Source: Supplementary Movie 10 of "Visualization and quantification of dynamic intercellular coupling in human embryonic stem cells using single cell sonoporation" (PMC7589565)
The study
The authors attach RGD-coated microbubbles to cultured human embryonic stem cells (line H9) and apply a short ultrasound pulse, meant to open a brief pore in the membrane of a cell carrying a bubble (sonoporation). They use this to study communication between cells through gap junctions.

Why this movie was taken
It is one of the calcium recordings in hESC colonies. Cells are loaded with the calcium indicator fura-2 AM. One pulse (about 8 µs, 0.4 MPa) targets a single cell with an attached microbubble. Single panel, 20× objective, 37 °C, ratiometric pseudocolour: hue encodes the 340/380 nm ratio (intracellular free calcium; by usual convention blue is low and red high, but no colour bar is shown), brightness encodes the 340 nm signal. Recordings generally ran 1 min before and 5 min after ultrasound; this file has 75 frames, with no clock or scale bar, and the frame interval and pulse frame are not stated.

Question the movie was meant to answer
Does intracellular calcium change in the colony after the pulse, and if so where, when and in what spatial pattern?

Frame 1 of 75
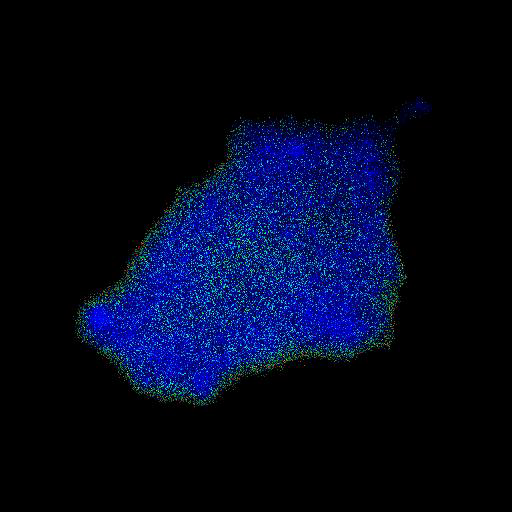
The colony is a compact sheet of human embryonic stem cells at rest, with free calcium low throughout: the fura-2 ratio sits near the low end in almost every region, and no cell or group stands out as raised. Animal cells generally hold cytosolic calcium near 100 nM, against more than 1 mM outside, by pumping it out across the plasma membrane and into the endoplasmic reticulum. That steep gradient makes even a brief membrane pore a strong signal. Human embryonic stem cells are also known to be joined by gap junctions, largely connexin 43, which pass small messengers such as IP3 and calcium between neighbours.

The pulse is meant to breach one bubble-bearing cell. Calcium entering there could stay in that cell, or spread through gap junctions, store release or ATP escaping into the medium; timing and pattern may help separate these, though a calcium map alone cannot prove the route.

Scattered higher-ratio pixels at the colony margin and through its middle probably reflect ratio noise where dye signal is weak, since they do not outline cells. A few rounded patches near the edge give stronger dye signal at the same low ratio, probably thicker or more heavily loaded cells. The target cell cannot be identified yet.

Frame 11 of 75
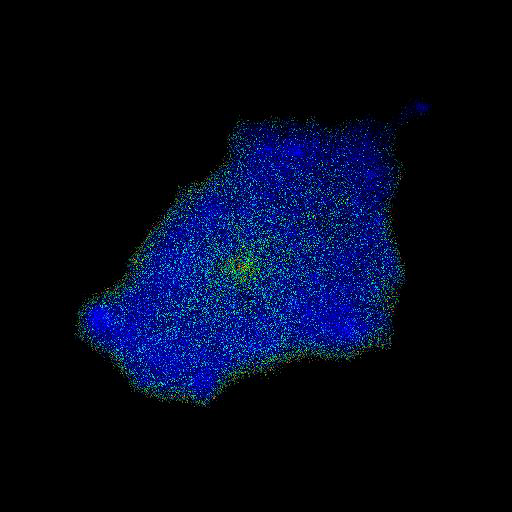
A small site inside the colony has now raised its free calcium, while the rest of the sheet stays near rest. The ratio is within its resting scatter there through frame 10, then in the single step to frame 11 it climbs into the middle and upper range, highest at the centre and fading outward. This cluster clearly exceeds the earlier pixel noise in the same dimly labelled region.

An abrupt, single focus well away from the margin is what a pore in one bubble-bearing cell would produce: external calcium runs down its gradient into the cytosol, probably with some release from the endoplasmic reticulum added. If the frames evenly cover about six minutes, frames 10 to 11 fall close to the expected pulse. In two companion recordings that mark the pulse, the calcium rise begins by the next frame, within about 3.5 s, so a pulse just before frame 11 is likely here. A spontaneous transient cannot be excluded from this alone.

The graded edge could mean that adjacent cells are already responding, or simply blur and noise around one cell, since no cell borders are resolved. There is no convincing spread across the colony yet.

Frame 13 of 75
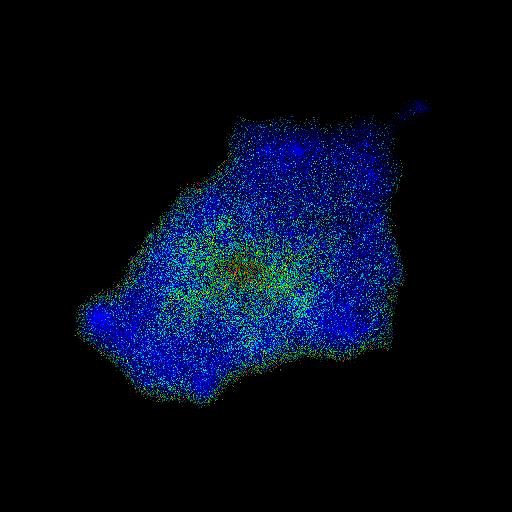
The calcium rise has now passed from the focus into the surrounding cells. In frame 12 the focus mainly strengthens, with a slight widening. By frame 13 intermediate ratios cover much of the mid-colony, reaching farther to both sides and below than above, while the upper colony and the far corners stay near rest.

Free calcium is heavily buffered and diffuses slowly, so a step this wide probably needs each cell to release its own stores, triggered by IP3 passing through gap junctions, by ATP acting on surface receptors, or by both. The front is lobed, with patches beyond its main edge, so cells probably differ in coupling or sensitivity. Neither feature separates the two routes.

The core has the highest ratio yet looks dimmer. Calcium binding should raise the 340 nm signal of fura-2, so the core has probably lost dye, as expected if it leaks through a pore. That favours sonoporation over a spontaneous transient, though weak signal makes the ratio there less reliable.

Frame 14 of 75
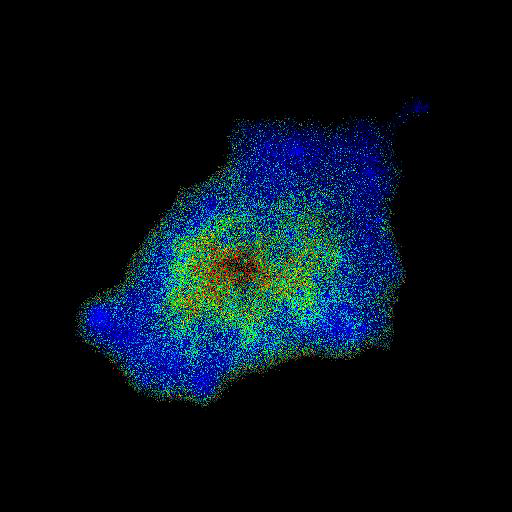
The cells recruited a frame ago are now raising their calcium further, and the wave is also still moving outward into new cells. In this one frame the part of the colony interior with a clearly raised ratio grows from about a fifth to nearly half, the front advances by about a third of its previous radius, and the average rise triples. Mid-colony ratios climb from intermediate toward the upper range, most strongly to the left of the focus, with the right flank also high. The response also fills in just above and to the upper right, while the upper colony and far corners remain near rest.

Patches well out on the left and right flanks are now high themselves. This fits cells releasing their own stores better than calcium simply diffusing from the wounded cell, which should give a steadily falling gradient. It still fits either IP3 through gap junctions or extracellular ATP.

The 340 nm signal rises slightly in the recruited cells, as calcium-bound fura-2 should, but in the core it falls further, to about 60–70% of its earlier level, despite a very high ratio. The loss deepens without widening, which points to dye leaking from the wounded cell rather than damage spreading to its neighbours.

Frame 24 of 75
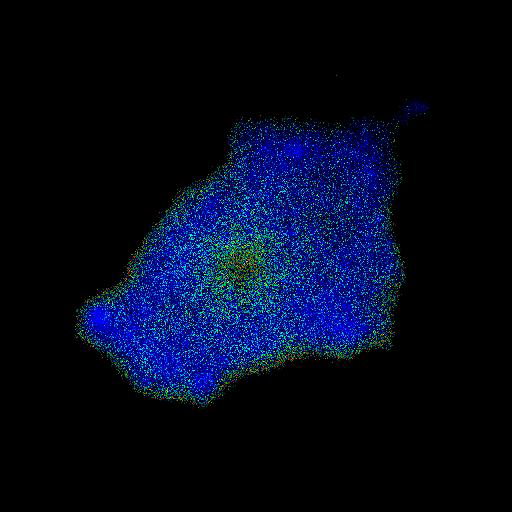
The wave has crested and most recruited cells have cleared their calcium, leaving a raised ratio mainly around the original focus. Calcium peaks first at the core, near frame 14, then across the mid-colony at frame 15, and at the outer cells at frames 15 to 16. The lower right margin peaks at frame 16 and is still partly raised at frame 19, as the middle declines. That outward lag fits a travelling signal, by either route. The wave reaches a broadly similar distance in most directions, running farthest to the lower right margin; the upper colony and far lower left lie beyond its reach and never clearly join.

By frame 21 most of the sheet is near rest, probably because IP3 or ATP has been degraded and calcium pumps are refilling the endoplasmic reticulum and exporting the rest. The focus falls more slowly, as expected if its pore leaks longer.

The core does not regain its lost 340 nm signal as its ratio drops back well within the displayed range: it stays at about half to 70% of its starting level, so real dye loss explains its darkness. That loss has also stopped deepening since about frame 15. Together with the falling ratio, this suggests that the leak has slowed, perhaps through partial resealing, although dye arriving from coupled neighbours could also hold the level.

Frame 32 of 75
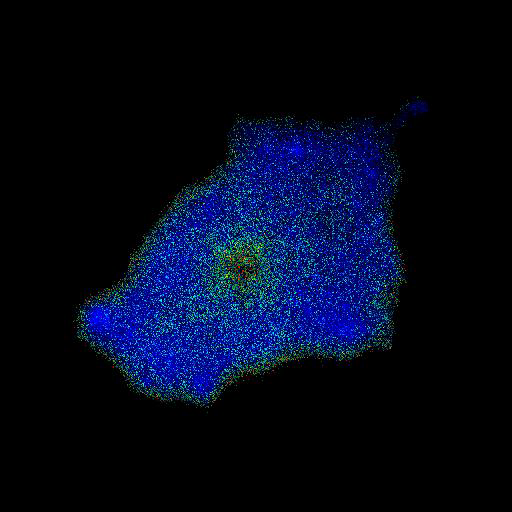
Calcium at the focus has stopped falling and is holding at a raised level, while the rest of the colony stays near rest. From frame 24 to 32 the ratio of the core and of the zone around it is flat, with frame-to-frame flicker but no second rise. The target cell is probably still leaking slowly, or too damaged to pump calcium out, so any resealing is likely to be incomplete. The intermediate ratios around it may be neighbours receiving some of that calcium, though cell borders remain unresolved.

No second wave leaves the focus, so high calcium there is not enough to keep recruiting cells. The IP3 or ATP signal may have been brief, neighbours may be refractory, or high calcium may have closed the gap junctions, as it is known to do with connexin 43 (PMC11432632).

The core also dims a little further relative to the rest of the colony. With ratios well inside the displayed range, this fits a small continuing loss of fura-2.

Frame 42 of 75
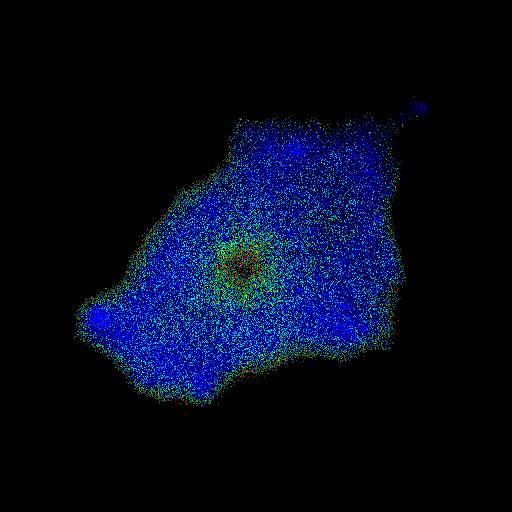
Calcium is now creeping up again around the focus and the raised zone is slowly widening, so the plateau has ended. The inner zone gains more high ratios through frames 34 to 40, and by frame 42 a broader ring of intermediate ratios surrounds it. The rest of the sheet stays near rest.

This differs from the first wave, which crossed much of the colony within a few frames. A slow, local, graded rise suggests a leak more than regenerative store release: the target cell is probably failing to reseal, with calcium seeping into coupled neighbours. Delayed injury to those neighbours would look similar. In a companion recording, cells near a wounded cell also raised their calcium slowly, long after the first wave, while keeping most of their dye.

The core has darkened further, so it is probably still losing dye. The ring has not: its 340 nm signal is almost unchanged while its ratio rises, and equally bright cells elsewhere in the colony keep a low ratio. Its widening is therefore best read as a real calcium rise in cells near the wound, not as a by-product of missing dye.

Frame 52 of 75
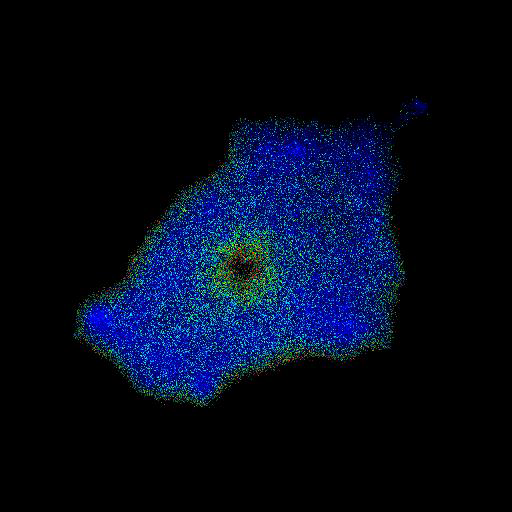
The wounded site is losing its cytosol faster again, while calcium in the zone around it edges up. From frame 42 to 52 the centre's dye signal drops from nearly half to about a third of its resting level, the steepest loss since the first seconds after onset in frames 11 to 15, and the dark centre enlarges. The highest ratios shift into a rim around it and the intermediate ring rises a little, while the rest of the sheet stays near rest.

This is local loss of fura-2: the remaining colony dims by only a few per cent, so photobleaching cannot account for one dark spot. The target cell is therefore probably still open, or dying. In a companion recording a lone sonoporated cell likewise lost most of its dye gradually while its ratio stayed high.

The ring keeps almost all of its dye as its ratio rises, so neighbours there are not visibly draining into the wound; they more likely take up calcium, through gap junctions still open to the damaged cell or through mild injury of their own. Direct damage to several cells at the centre, or their detachment, could also enlarge the dark spot.

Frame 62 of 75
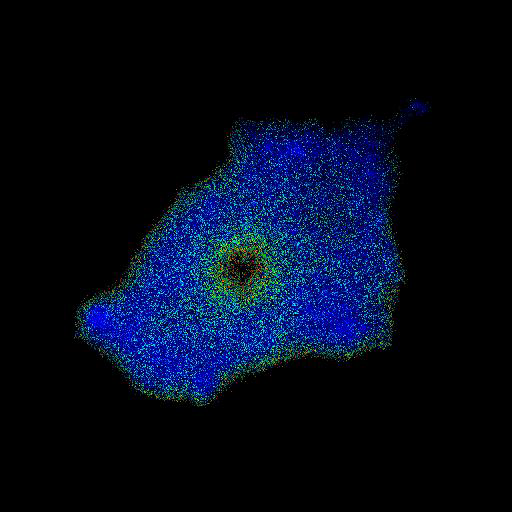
The wounded site is still losing dye, slowly and without triggering the rest of the colony. From frame 52 to 62 the loss continues at the nearly empty centre and becomes clear in the shell just outside it, while the high-ratio rim and intermediate ring shift slightly outward. The surrounding sheet stays near rest.

The slow, graded spread fits fura-2 draining from the nearest coupled cells into a target cell that is still open or dead. Detachment should leave a more abrupt edge, though noise could soften one. Neighbours rupturing in turn would probably release ATP and start fresh calcium waves; none appears, which makes that less likely but does not exclude quiet injury, particularly if cells are refractory. If the drain is real, the gap junctions have not sealed the wound off.

The centre now mixes isolated low and high ratios, so its calcium can no longer be read. The ring is different: it keeps most of its dye, and its ratio is far higher than at equally dim places along the colony margin. A real calcium rise in neighbours therefore explains the ring better than scarce dye does.

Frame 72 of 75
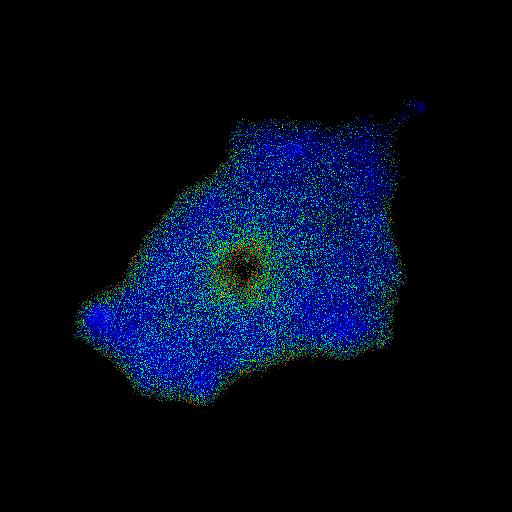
The calcium disturbance around the wound has stopped advancing, but the wounded site itself is still emptying. From frame 62 to 72 the rim and intermediate ring show no clear change beyond frame-to-frame flicker, while the centre and the shell next to it go on losing fura-2, leaving the middle with roughly a quarter or less of its resting signal. The rest of the colony remains near resting calcium, with no second wave.

Continuing dye loss means the site has probably not sealed: a cell that had closed would stay dark, because lost fura-2 is not replaced, but should not go on darkening faster than its surroundings. A ring that holds steady would fit neighbours whose pumps now balance the calcium reaching them, gap junctions gradually closing under high calcium, or mild injury that has stopped extending; the ratio map cannot separate these.

Cells beyond the ring have kept calcium low since the first wave, so their pumps and membranes are probably intact.

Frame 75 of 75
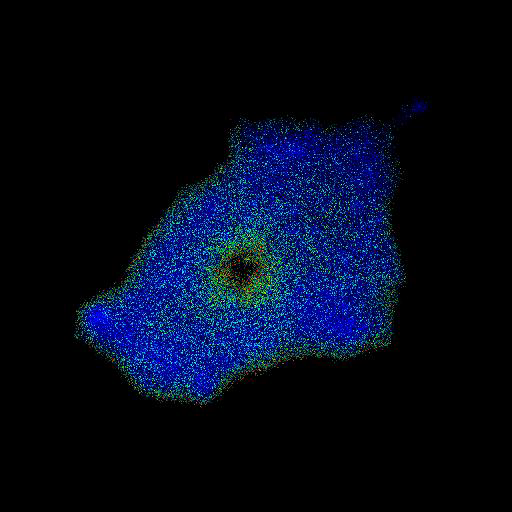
The colony does not visibly change over these last frames: the target site stays almost empty of fura-2, the rim and ring only flicker, and the surrounding cells hold calcium near rest. The wound has therefore neither recovered nor recruited the sheet again by the end of the recording.

The movie shows two separable responses. A fast calcium wave left one focus, crossed much of the colony and cleared within about ten frames, so most responding cells could restore their calcium balance. A slow local disturbance then persisted: probably a target cell that lost its contents, with raised calcium in neighbours that kept most of their dye. Only the centre's late ratio is unreadable for lack of dye. Mechanically stimulated astrocytes show a similar pairing, a persistent rise nearby carried by gap junctions and a transient distant one carried by ATP (PMC5640625); whether that applies here is a guess.

What carried the wave stays open. In companion recordings of separated cells, cells out of contact with the sonoporated one did not respond, even one a short gap away, which favours contact. Blocking connexin channels or breaking down extracellular ATP would test it.

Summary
Human embryonic stem cells keep cytosolic calcium low with pumps and can pass signals through gap junctions or by released ATP. The colony rested with low fura-2 ratios through frame 10. At frame 11 calcium rose at one interior focus, as expected if a bubble-bearing cell was porated, although the pulse frame is unmarked. By frame 13 the rise had reached much of the mid-colony. It peaked at frames 15–16, last at the lower right margin, and had largely cleared by frame 21, so most responding cells probably restored their calcium balance. The size of the wave suggests store release triggered by IP3 or ATP, but neither was imaged. The focus lost dye in two steps: a sudden drop in frames 11–15, a pause to about frame 30, then a slow loss that was fastest in frames 42–52 and still going on near the end. From about frame 24 it kept a raised ratio, and after frame 32 a ring of raised calcium widened around it until about frame 62. The target cell probably stayed open or died. Cells in the ring kept most of their dye, so their calcium rise is probably real.

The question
Yes: calcium very probably changed in the colony, but the movie answers the question only partly. Where and in what pattern are fairly clear: a single focus (frame 11), a lobed spread through the mid-colony (frames 13–14), a broadly round wave at its peak (frames 15–16) that ran farthest to the lower right margin, and return to near rest outside the focus (frames 21–24). The upper colony and far lower left lay beyond its reach. When is known only in frames; delay after the pulse and wave speed cannot be calculated, though in companion recordings with a marked pulse the rise begins by the next frame. Late ratios (frames 32–75) are unreadable only at the emptied centre. One recording without a control cannot prove that ultrasound was the cause.

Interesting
1. The wave stopped at a broadly similar distance in most directions, sparing the upper colony (frames 13–19). A signal fading with distance explains most of this; the longer run to the lower right margin may reflect stronger coupling or receptor sensitivity there. The carrier is unsettled. In companion recordings, separated cells near a sonoporated cell stayed silent, which favours contact; but in another colony isolated patches responded beyond quiet cells, which fits a released signal or uneven sensitivity. Other epithelia differ too: the wound wave needs gap junctions in fly epidermis (PMC3629559), but neither gap-junction block nor apyrase reduced its spread in corneal epithelium, whereas emptying stores did (PMC11023258). Gap-junction block, apyrase and thapsigargin in hESC colonies would help separate these.

2. Dye loss at the focus paused while its calcium fell, then resumed (frames 15–52). The target cell may have resealed partly and then failed, or neighbours may have briefly topped up its dye. I am confident of the two steps, less of the cause. Raw 340 and 380 nm images, with propidium iodide added at different times, would test it.

3. A ring of raised calcium widened slowly without a second wave and without much dye loss of its own (frames 32–62). Calcium may seep through junctions still open to the damaged cell, or neighbours may be mildly injured; only the innermost shell seems to drain dye, from about frame 52. I am moderately confident of the calcium rise, less of the route. A connexin blocker added after the wave, with brightfield and viability imaging, would test it.

